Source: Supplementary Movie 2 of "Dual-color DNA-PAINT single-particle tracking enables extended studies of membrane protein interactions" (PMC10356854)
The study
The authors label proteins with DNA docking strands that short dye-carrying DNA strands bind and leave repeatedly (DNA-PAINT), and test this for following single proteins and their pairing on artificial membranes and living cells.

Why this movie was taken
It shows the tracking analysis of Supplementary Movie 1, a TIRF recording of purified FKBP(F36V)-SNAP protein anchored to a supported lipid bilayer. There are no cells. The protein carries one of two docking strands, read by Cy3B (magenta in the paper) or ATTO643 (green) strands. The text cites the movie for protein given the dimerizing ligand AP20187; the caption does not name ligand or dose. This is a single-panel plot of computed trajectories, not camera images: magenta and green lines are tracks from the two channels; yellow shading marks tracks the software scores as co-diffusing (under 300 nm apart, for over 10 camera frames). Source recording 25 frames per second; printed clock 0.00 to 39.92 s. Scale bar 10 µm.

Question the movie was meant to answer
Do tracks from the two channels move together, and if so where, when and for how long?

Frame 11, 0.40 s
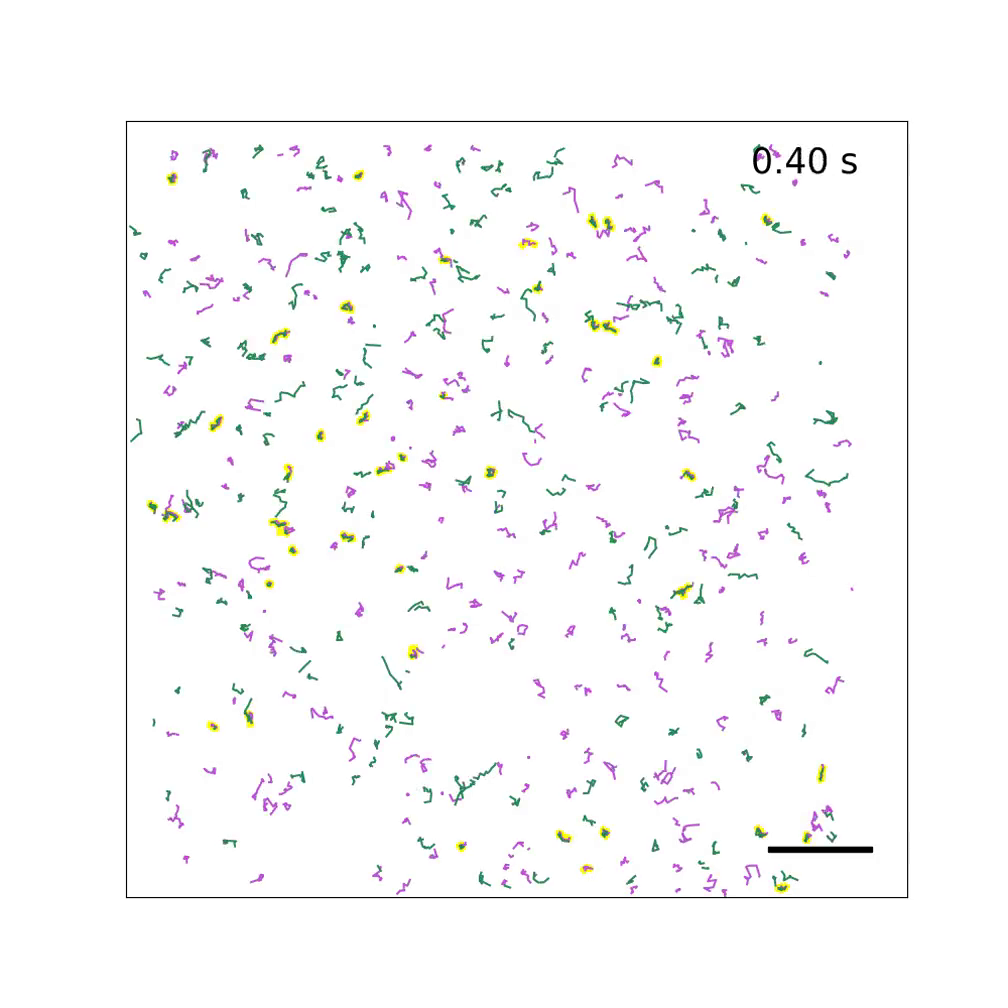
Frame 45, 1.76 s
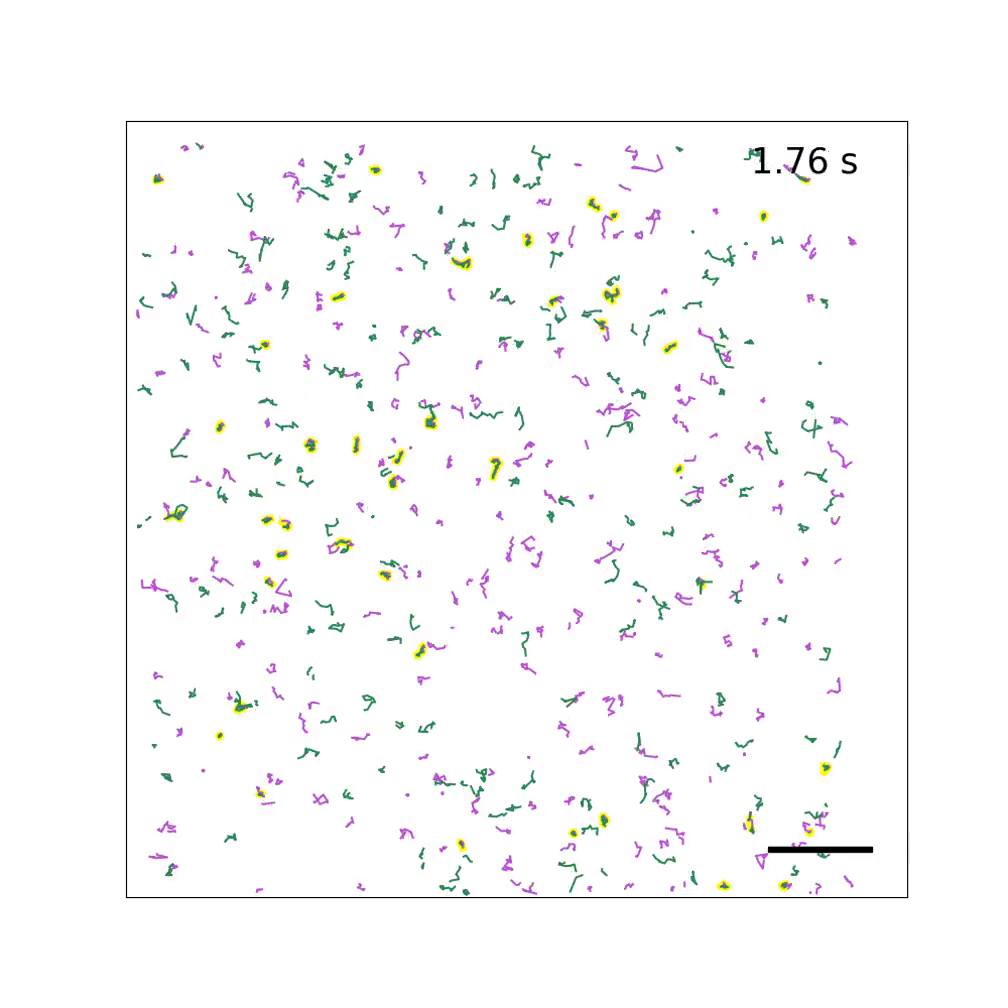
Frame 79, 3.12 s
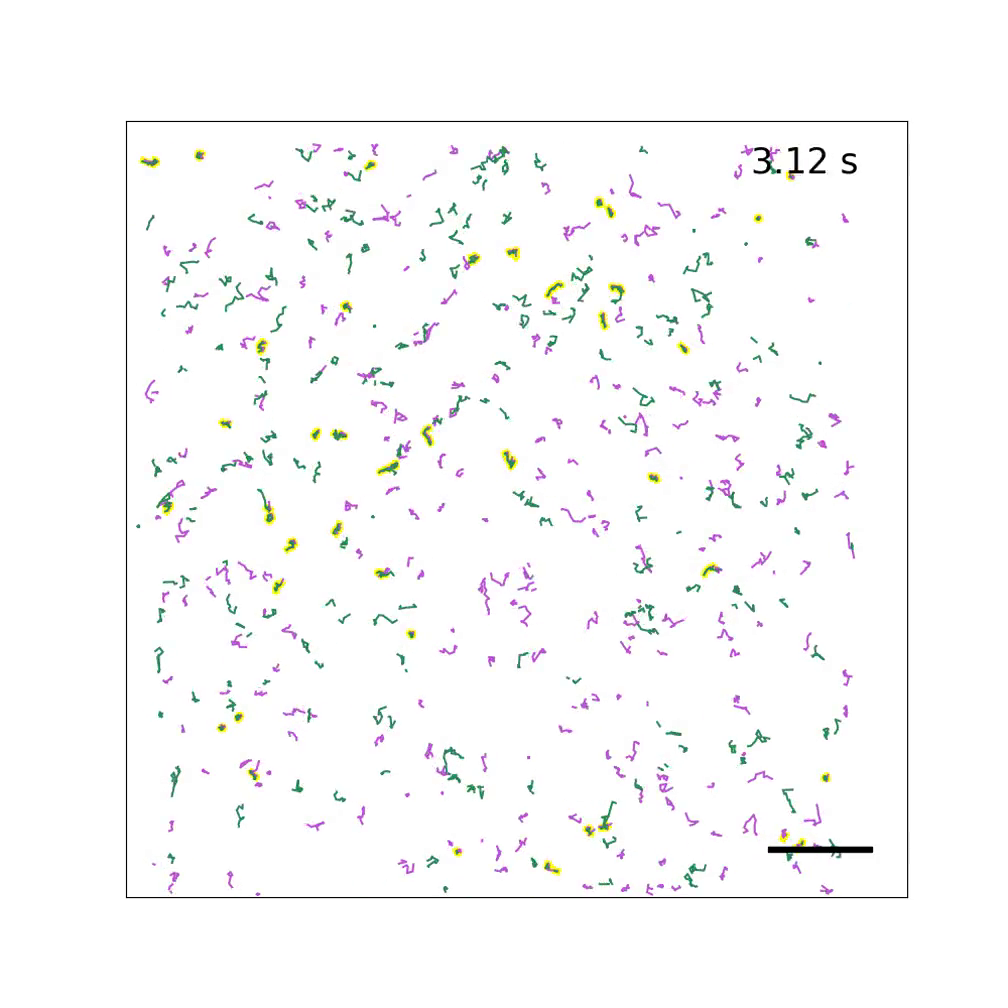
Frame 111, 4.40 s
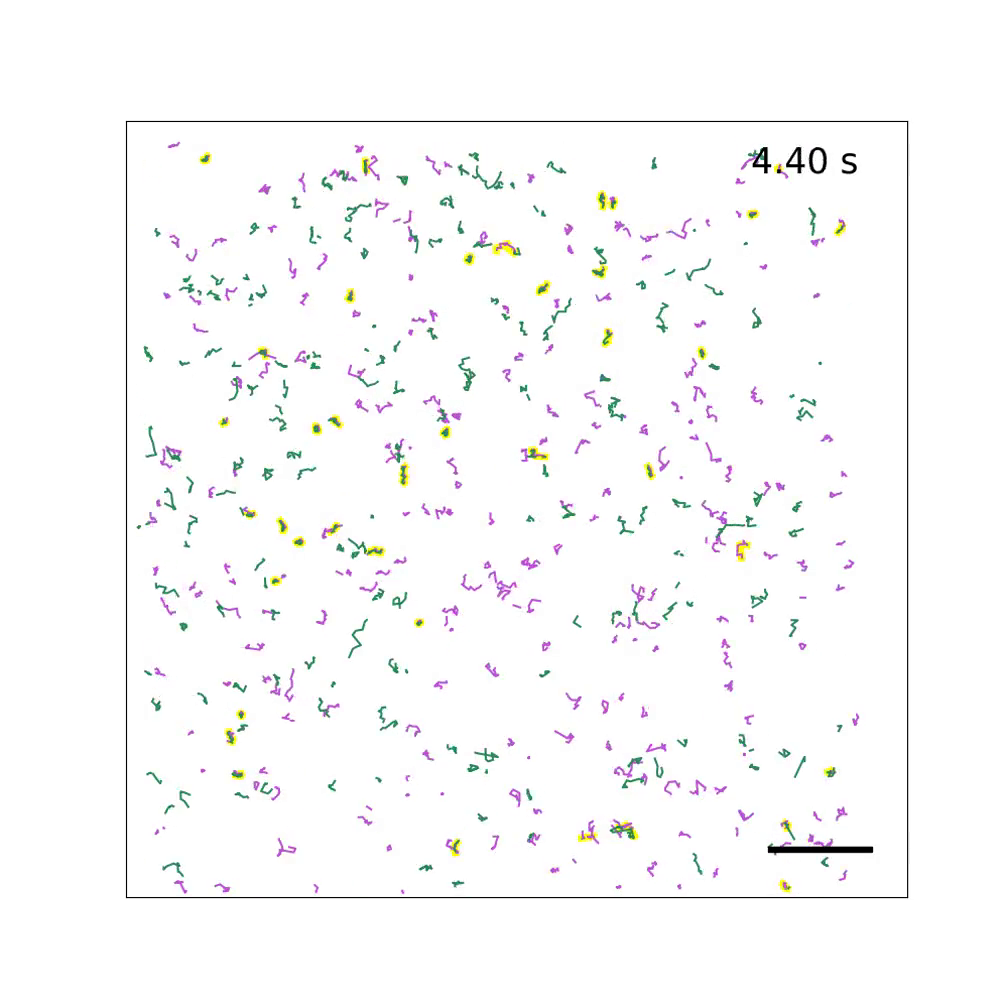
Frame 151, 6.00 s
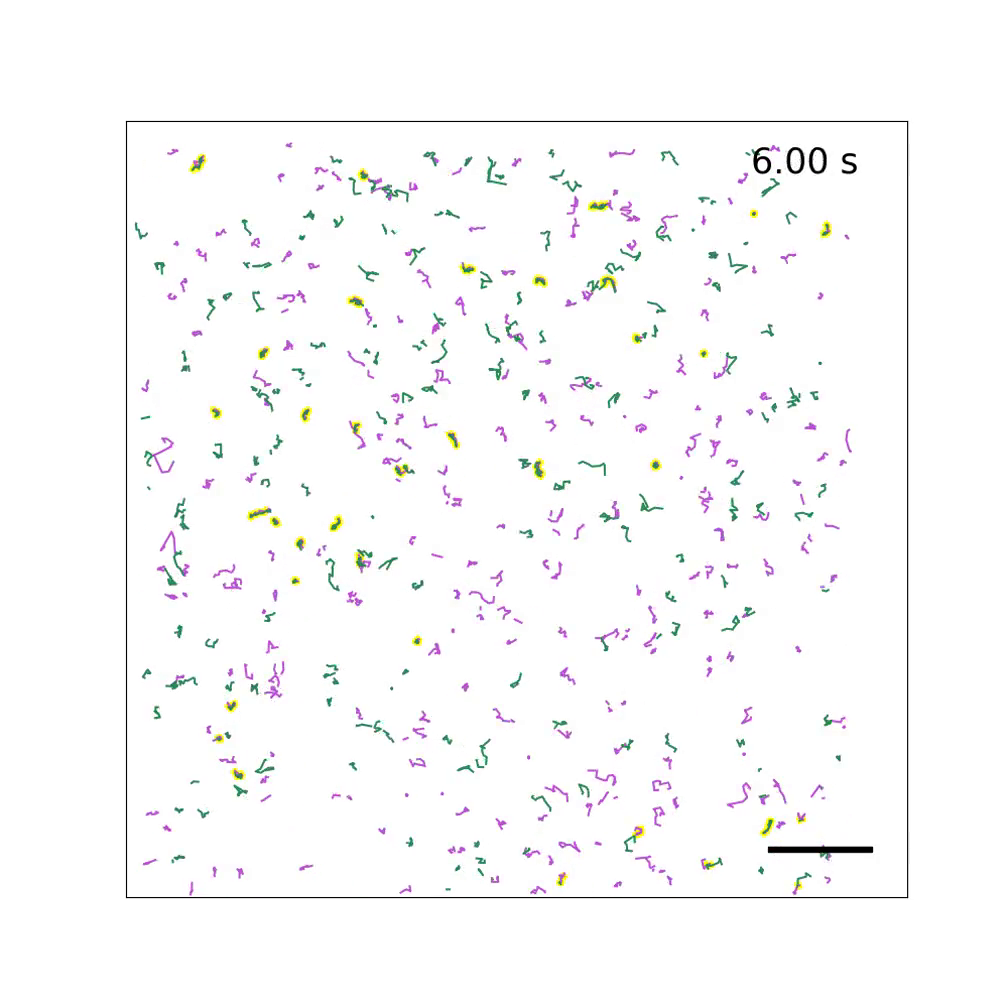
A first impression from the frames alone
Pairs are nearly absent from one large region although both channels have tracks there. Seen: marks are scattered over the upper and left areas and along the lower edge, yet are almost missing from a broad region below and right of centre throughout. Both Cy3B and ATTO643 tracks occur there. Inference: free mixing at 0.3–0.5 µm²/s moves pairs only about 7–9 µm in 40 s, so a true dimer gradient could persist during the movie but needs a cause. Channel registration error beyond 300 nm in that region would hide real dimers, and a curved or tilted error could leave both an upper and a lower band where pairs are found. If so, the pair count and its edge-related gains and losses are partly optical.

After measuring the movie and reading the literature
Gap between protein pairs is probably chance
In one recording, a large area of an artificial membrane shows almost no paired proteins for 40 seconds; misaligned colours do not explain it, and it is about what a few dozen slow, long-lived pairs scattered at random could leave.

Two things limit this report: one gap in one movie was examined, and the number of independent dimers is not known.

The gap is real. Right of and below centre, in 11% of the plotted membrane, about 15 ATTO643 and 34 Cy3B track pieces are present per frame, but only 0.20 pair marks. Area predicts 3.6 and the product of track densities 2.8. A few pairs appear early; none in the last 16 s.

The proposed optical cause is not supported. If misaligned colours hid dimers, each would still be a green and a magenta track moving together at a steady offset. No such offset appeared in the whole gap or in any of its four halves, while artificial hidden pairs made from 10% of green tracks were recovered in all five regions, including when the offset drifted across the gap. About one hidden pair per frame is detectable; nearly four would be expected. Offsets just beyond 300 nm are tested less well, because green lines overdraw magenta. In Movie 1 the displayed channels separate smoothly towards the right by up to about 0.3 µm, yet pairs are circled there. The paper reports bead correction with 32 nm error.

Ordinary chance is the likeliest cause, by inference. Some 30-40 dimers are marked at once, and published dimers last tens of seconds or longer. At 0.33 µm²/s each explores a small patch in 40 s, so starting position dominates. With 35 to 60 simulated dimers, 17-45% of runs leave an equally large empty circle. Weighting starts by both track densities gives 33-55%.

Some results point the other way. With 75 to 90 dimers and random starts the chance falls to 2.5-6.5%, and with 130 below 2%. My linking gives 95-172 tracks. I think many are fragments, since only six begin in the interior away from earlier marks, but this is not proven, and three of the six are in the box. Two of six snapshots show a larger gap than random at P below 0.05. ATTO643 tracks are sparser in the gap and persist slightly less, 71% against 79%, so a minor detection effect is likely.

Movie 1 has gaps elsewhere, and these are ordinary in size. Fig. 1d and Supplementary Figs 2-4 also plot patchy dimers with gaps in different places, which argues against a fixed optical fault. The passages I read do not discuss them. One side finding: Movie 2's pairs did not match Movie 1's circles under any flip or lag tried, despite the caption.

A modest true unevenness of dimers remains possible; its cause is untested.

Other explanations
(a) Registration error beyond 300 nm hides the dimers: about 3%. Against: 0 of 5 regions show an offset peak while injection works in 5 of 5, and stated error is 32 nm. Remaining room: 2% or fewer of green tracks, or offsets of 0.3-0.5 µm, where overdrawing lowers sensitivity. (b) Low ATTO643 density or poorer ATTO643 tracking in the gap as the sole cause: about 7%. For: green share 7.2% on 11.2% of area; a green piece is still found nearby 0.48 s later in 71% of cases in the box (n = 463) against 79% elsewhere, though crowding outside inflates the latter; Cy3B 85% against 83%. Against: the density product still predicts 2.8 pairs per frame against 0.20 seen, and an 8-point loss is too small. (c) Truly uneven dimers (patchy ligand, membrane or delivery): about 15%. For: snapshot P 0.03-0.04 in 2 of 6 frames and small P if turnover is high. Against: ordinary at low turnover; no cause seen.

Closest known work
Nearest: PMC10356854 (opened; source): same system, plots similarly patchy dimer maps and states the registration error, but does not discuss gaps. What is left beyond it is only a check that one gap is not optical and is compatible with chance. PMC8295357 (opened, passages): DNA-PAINT tracking of DNA origami on supported bilayers; same labelling principle, no dimer map in the passages read. PMC4981600 (opened, passages): simulations where membrane domains change ErbB dimerization; relevant to rival (c), but domains were not shown here. PMC9576791 (not opened; abstract only): chromatic correction for two-colour localization.

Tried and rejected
First void simulation: P = 0.015 for empty radius and 0 of 200 runs for empty area, in both movies. It treated fragments of one pair as independent births and lacked trail smoothing; replaced by checks. In a check, 130 shorter-lived dimers also failed to give the observed empty area (P 0.000). Its Movie 1 simulations were uninformative because brief circles fill gaps; filtered version in a check. First injection test used exact copies and overstated sensitivity; replaced by checks. The radial count showed a mild excess at 6-12 px in the gap (7.8 and 6.7 against about 5.2); no coherent offset was found in two dimensions. Movie 1 could not serve as the raw version of this field; only one scale was searched across all lags. A check gave no output.

